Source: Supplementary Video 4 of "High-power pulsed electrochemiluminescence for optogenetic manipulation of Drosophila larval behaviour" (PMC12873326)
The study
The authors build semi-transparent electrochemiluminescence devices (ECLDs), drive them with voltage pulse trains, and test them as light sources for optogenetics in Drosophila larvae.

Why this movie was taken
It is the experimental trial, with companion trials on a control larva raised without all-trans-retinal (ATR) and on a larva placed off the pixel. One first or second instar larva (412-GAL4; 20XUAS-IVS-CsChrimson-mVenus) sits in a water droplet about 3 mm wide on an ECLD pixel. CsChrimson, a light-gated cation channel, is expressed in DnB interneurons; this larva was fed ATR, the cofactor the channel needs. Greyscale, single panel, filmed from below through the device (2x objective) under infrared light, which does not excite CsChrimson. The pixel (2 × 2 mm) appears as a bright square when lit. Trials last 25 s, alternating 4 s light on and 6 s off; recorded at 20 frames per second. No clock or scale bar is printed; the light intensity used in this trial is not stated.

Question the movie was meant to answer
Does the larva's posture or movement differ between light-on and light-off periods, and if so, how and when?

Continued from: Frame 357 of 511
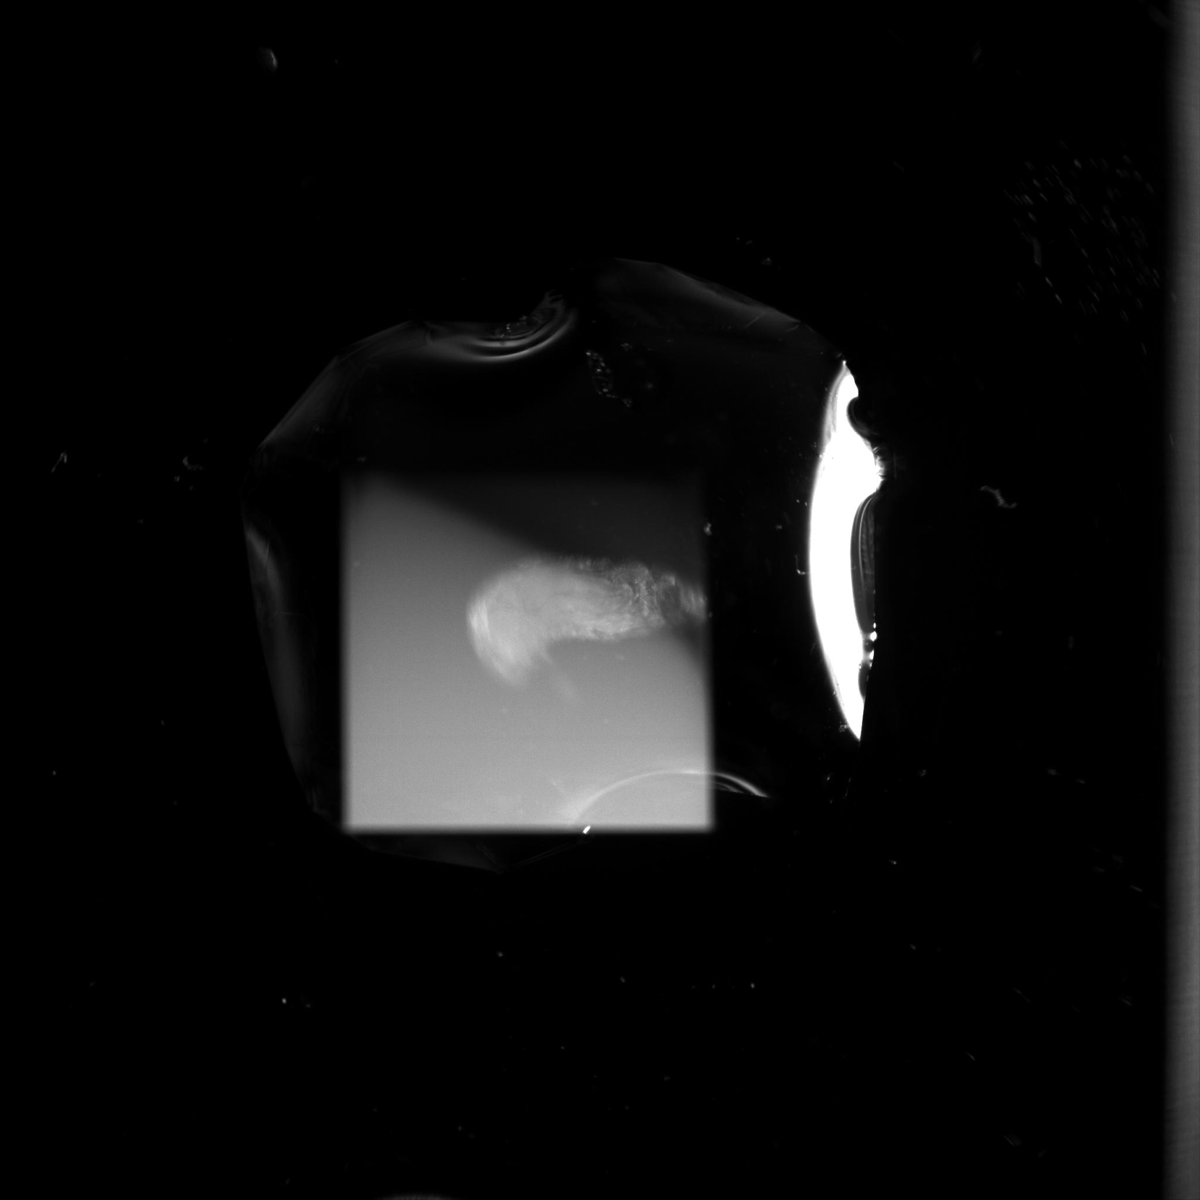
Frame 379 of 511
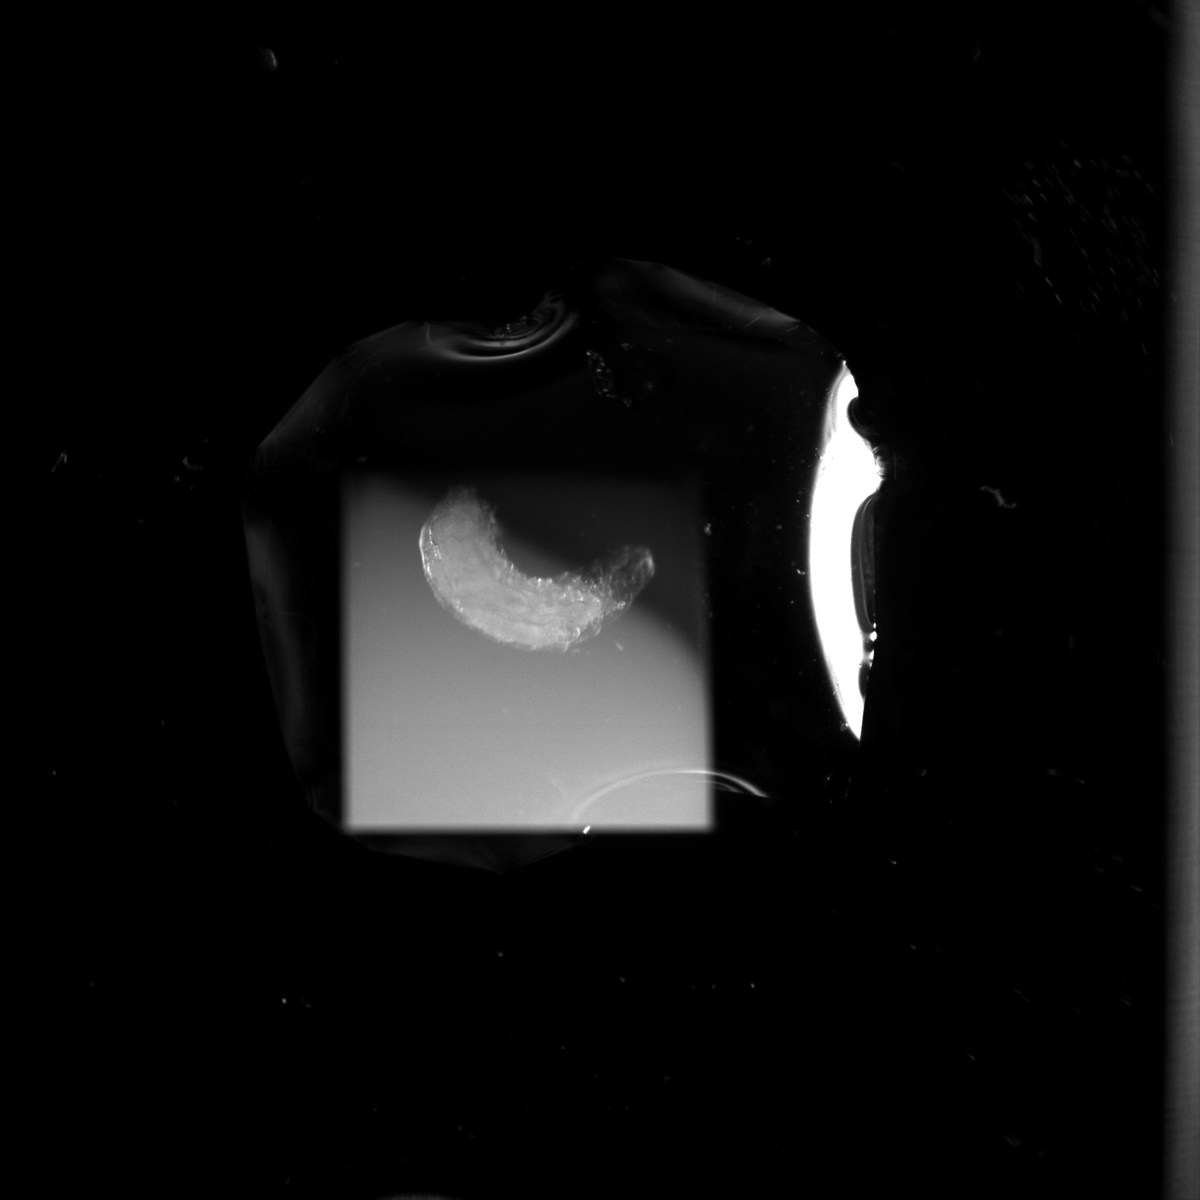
The larva seems to turn about its long axis while it bends under continuous light, which looks like a partial roll. At about 2.85 to 3.1 s two thin dark lines run side by side along the tail half, as the paired dorsal tracheal trunks would if the back now faced the viewer; they were not visible in the straight larva before this pulse. The head half then swings quickly across, and the body is extended and nearly straight by about 3.4 s. Both ends curl the opposite way, forming a deep C by about 3.7 s that is nearly still for the last 0.2 s, with the pixel still bright.

The curve has therefore reversed, but the muscles need not have changed sides. In this C a dark line again lies near the convex flank, so a half-turn could have carried the same anatomical bend to the other side. Alternatively, the elongated stage was a true unbending, and premotor circuits on the opposite side took over. Blur hides the lines between these postures, so the choice is open. Other work finds that activating 412-GAL4 neurons causes bending at low light and bending followed by rolling at higher light (PMC5869015), so attempted rolling would fit. Because this C forms just before light-off, its release in darkness will be a useful test.

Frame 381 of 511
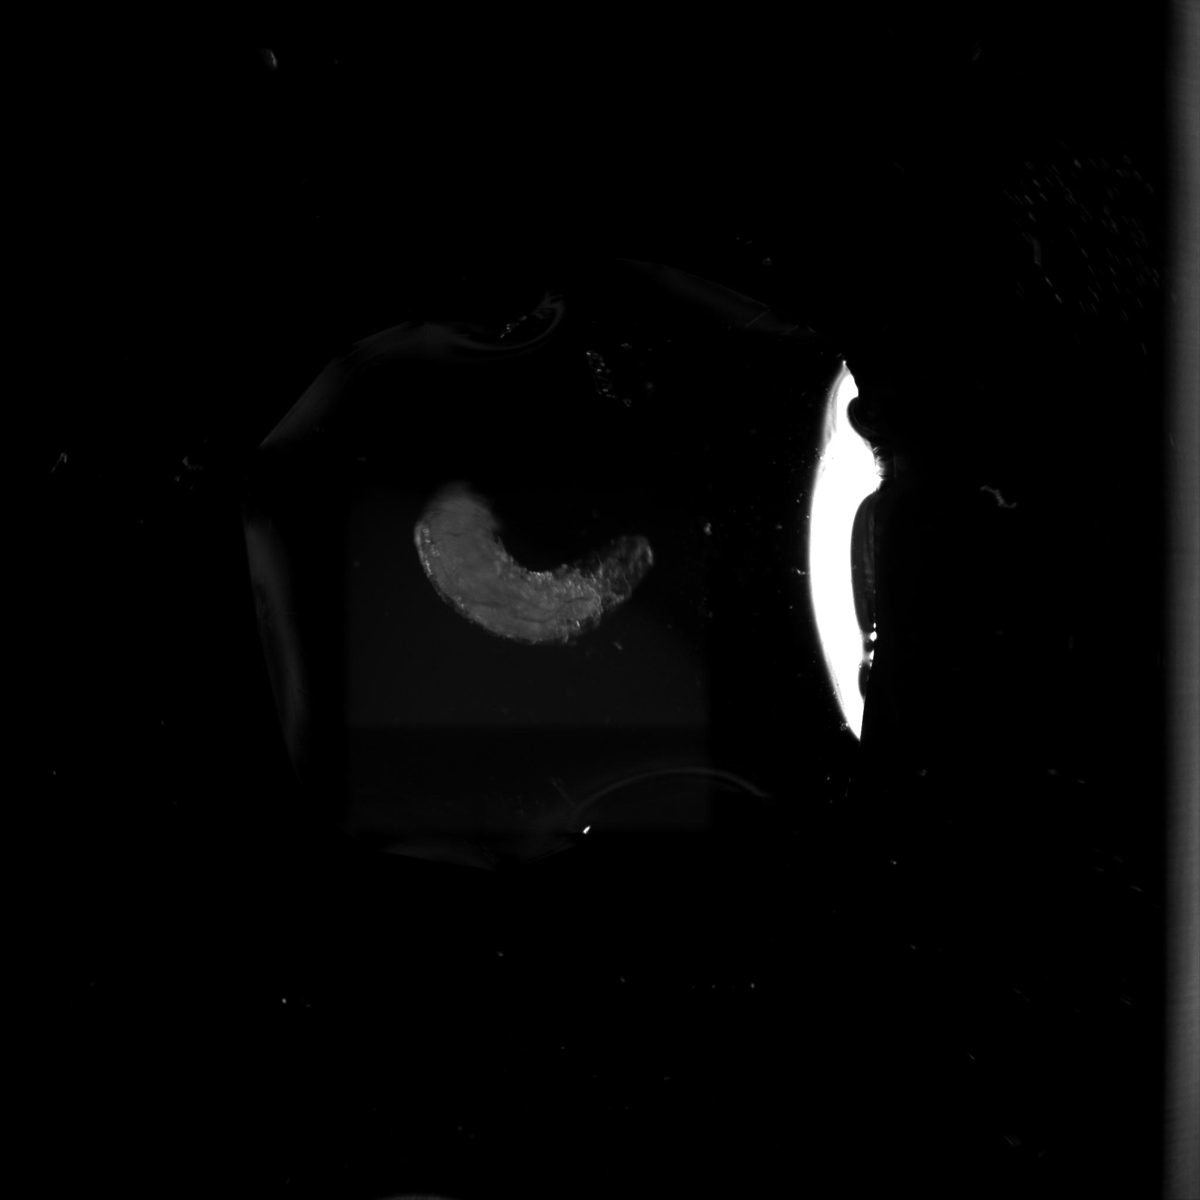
The larva still holds its deep C as the light goes off, so the bend outlasts the pulse at least briefly. Through the final lit moments and into the first dim frame, both ends stay curled to the same side and the gap between them hardly changes. The body only drifts by about two percent of its length, without clearly opening.

This is expected: darkness has lasted 0.05 s at most. CsChrimson needs tens of milliseconds to close, and firing in the premotor and motor circuits, along with muscle tension, should decay more slowly still. The body's dimming is lost pixel light, not reduced neural activity.

The first pulse ended with the bend already opening, which weakened the link between straightening and light-off. Here the C is nearly steady at light-off, so straightening over the next second would better support a need for continued DnB drive. Spontaneous release remains possible, since the larva has also opened bends under light.

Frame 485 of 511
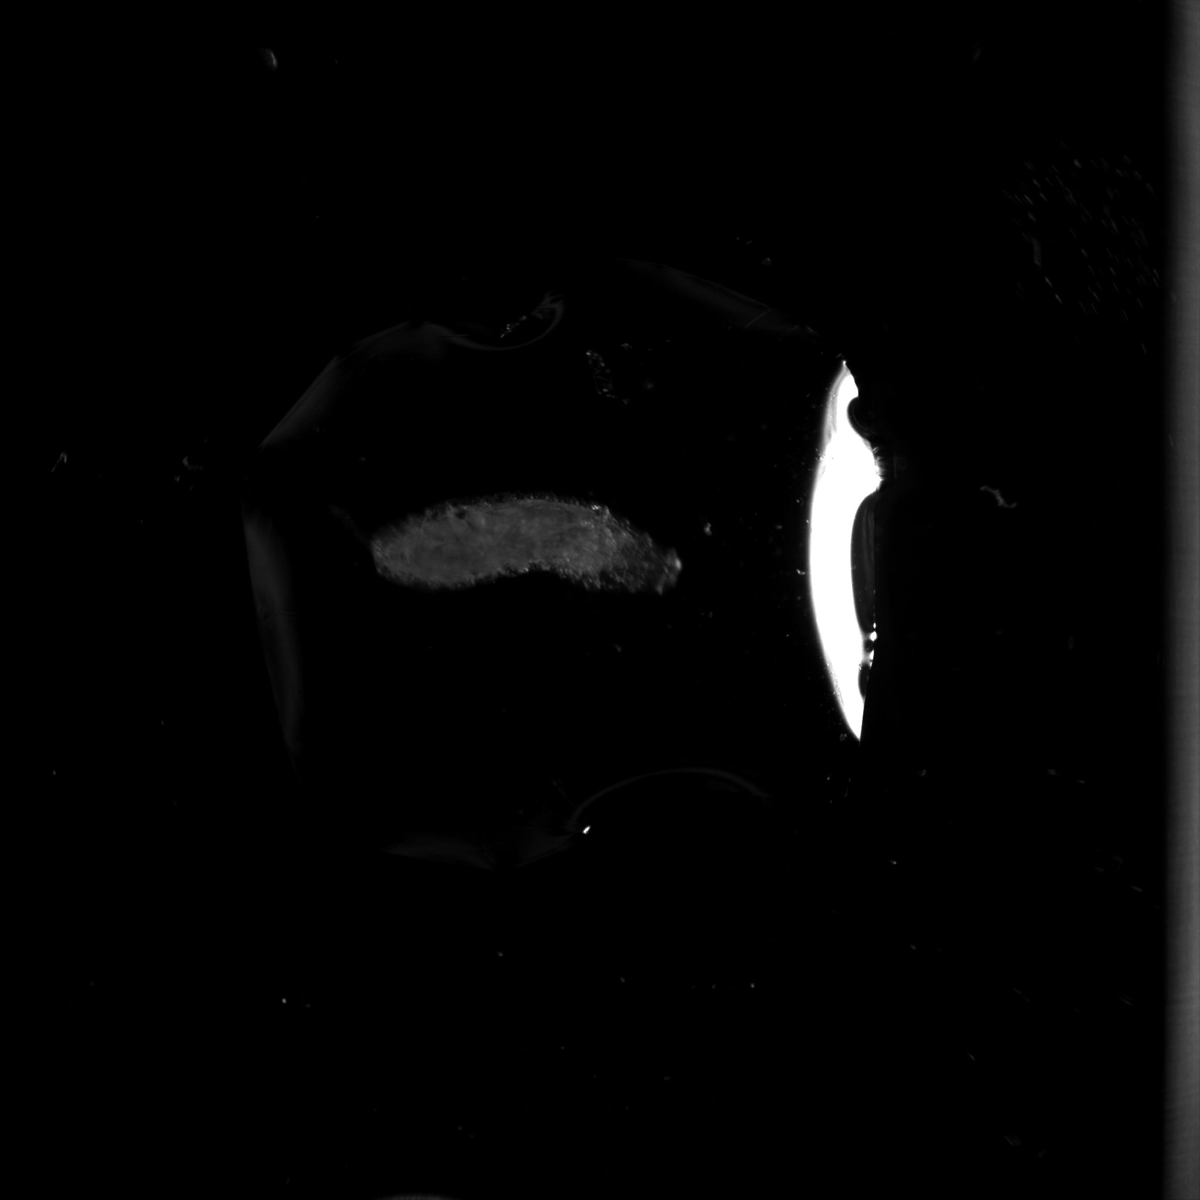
The larva loses its deep C soon after light-off and does not form another during about 5 s of darkness. Opening begins within 0.2 s, and the body is nearly straight by about 0.65 s. As that C was nearly steady when the pulse ended, this is better evidence than the first pulse gave that bending needs continued DnB drive. CsChrimson should close well before the body is straight, so the time in between probably covers decaying circuit activity and falling muscle tension, with internal pressure and cuticle elasticity, or active contraction of the other flank, extending the tube. Spontaneous release remains possible, but two pulses now give the same sequence.

The larva stays active in the dark. Its tapered tip swings gently one way and partly back, the body shortens by about a tenth, and a shallow curve forms on the flank opposite the last C. These changes probably reflect its own motor activity, without a clear crawling wave. The dark paired rods behind the tapered tip are visible again, resembling mouth hooks and supporting that end as the head. At the very end the head half starts to move faster.

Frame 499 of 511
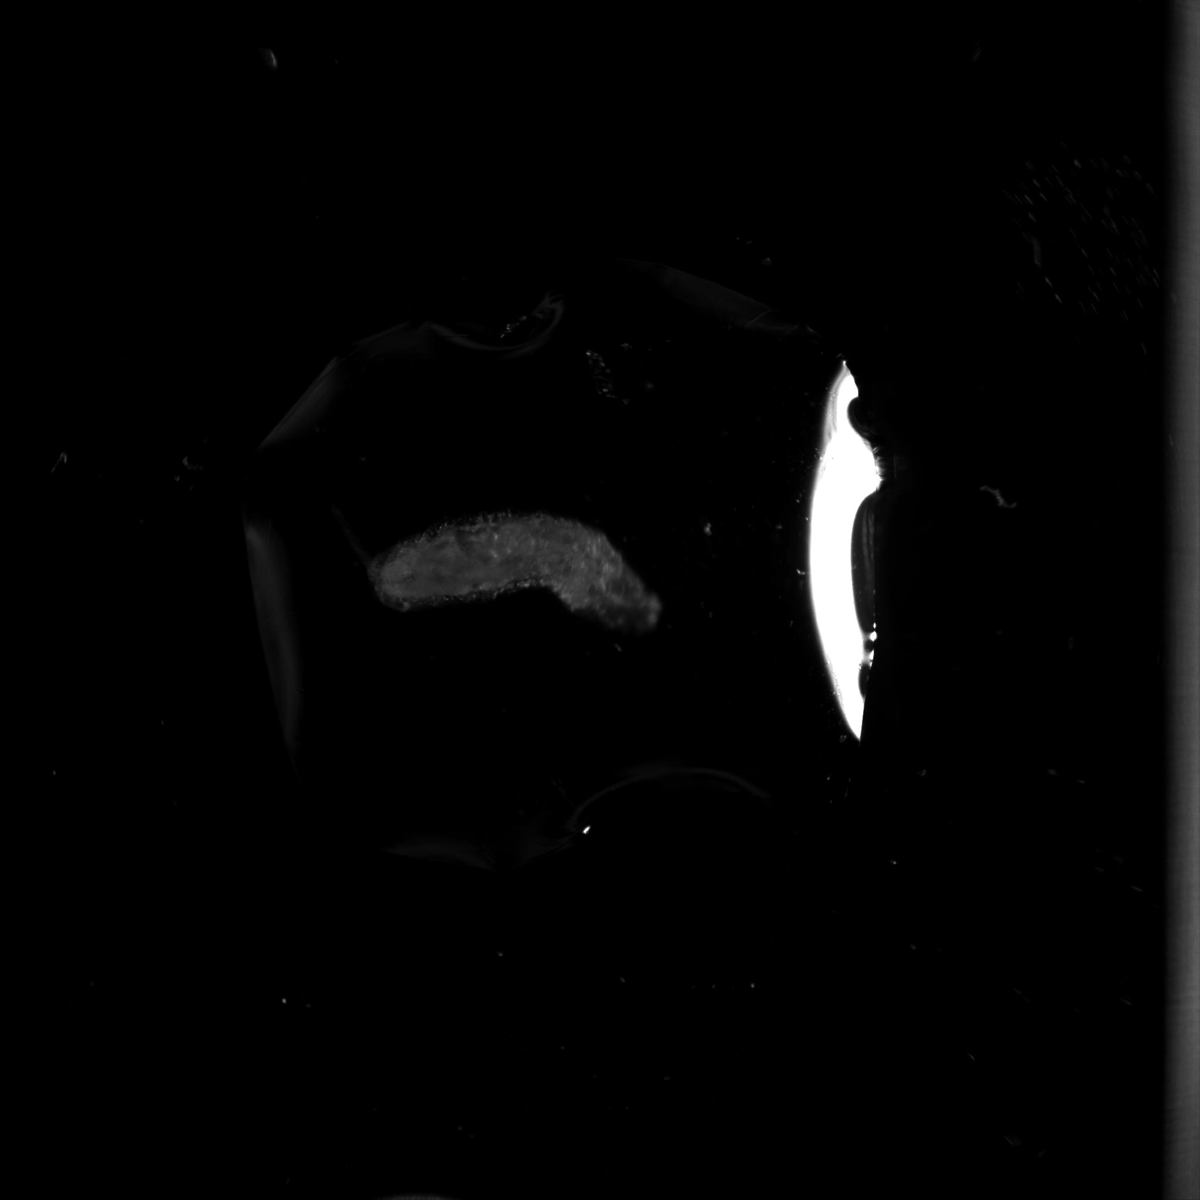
The larva produces a quick burst of bending in the dark, about 5.2 to 5.9 s after light-off, so its own motor circuits can drive fast movement without light. The tapered half swings toward the already concave flank by about a tenth of body length in 0.25 s, swings back, then flicks the same way again, further and within about 0.1 s, blurring as it goes. Both ends draw in early on, shortening the body slightly. By the end the whole body has also shifted toward the concave side.

CsChrimson should have closed seconds ago, so this is probably spontaneous turning or casting, from brief one-sided muscle shortening. The tapered tip goes out of focus, perhaps because it tilts out of the imaging plane.

Speed alone therefore cannot mark a light response. The present curve is moderate and still not the deep C seen under light. The next pulse, due within about 0.1 s, will start from a bent, active larva.

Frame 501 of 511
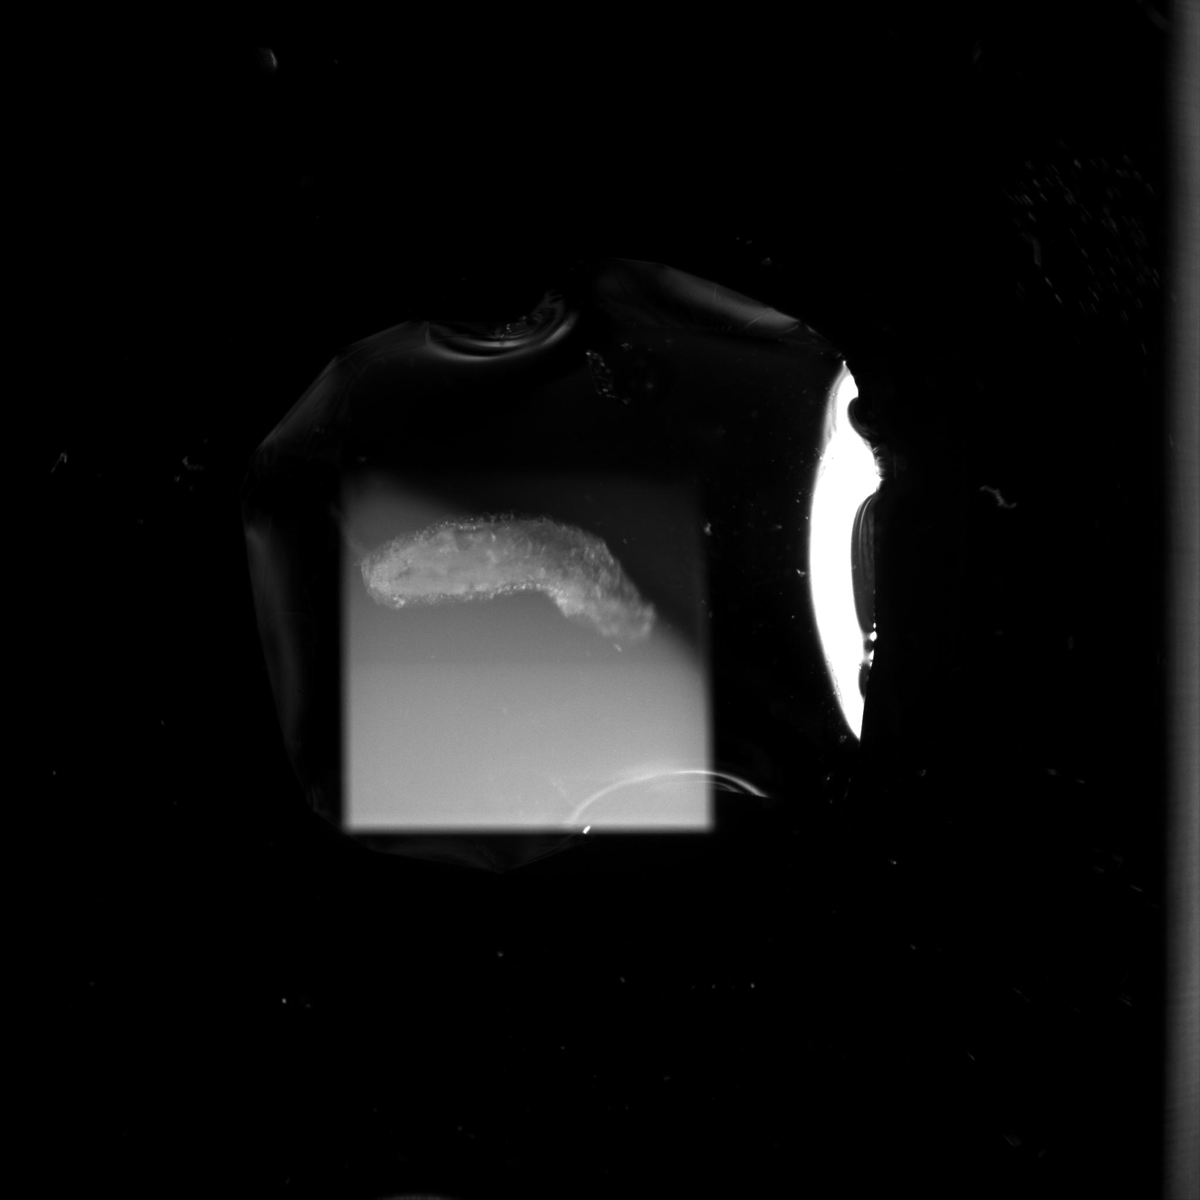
The larva enters the third pulse already moderately bent and still moving on its own, before CsChrimson could have altered its posture. Over 0.1 s the whole body slides by about two percent of its length toward the blunt end, while the curve hardly changes. The slide began in the last dark frame, so it is probably the tail of the spontaneous burst rather than a light response.

The pixel has been on for at most about 0.05 s. CsChrimson in lit DnB neurons should be opening, but a bend would be unexpected this early given the earlier delays. The larva's whole length now lies within the pixel, although the tapered half borders its dim corner, so DnB neurons along the nerve cord may be driven more evenly than before.

Only about 0.5 s of recording remains, so lack of a deep C would not argue against a response. Fast movement would also be hard to separate from the burst already under way.

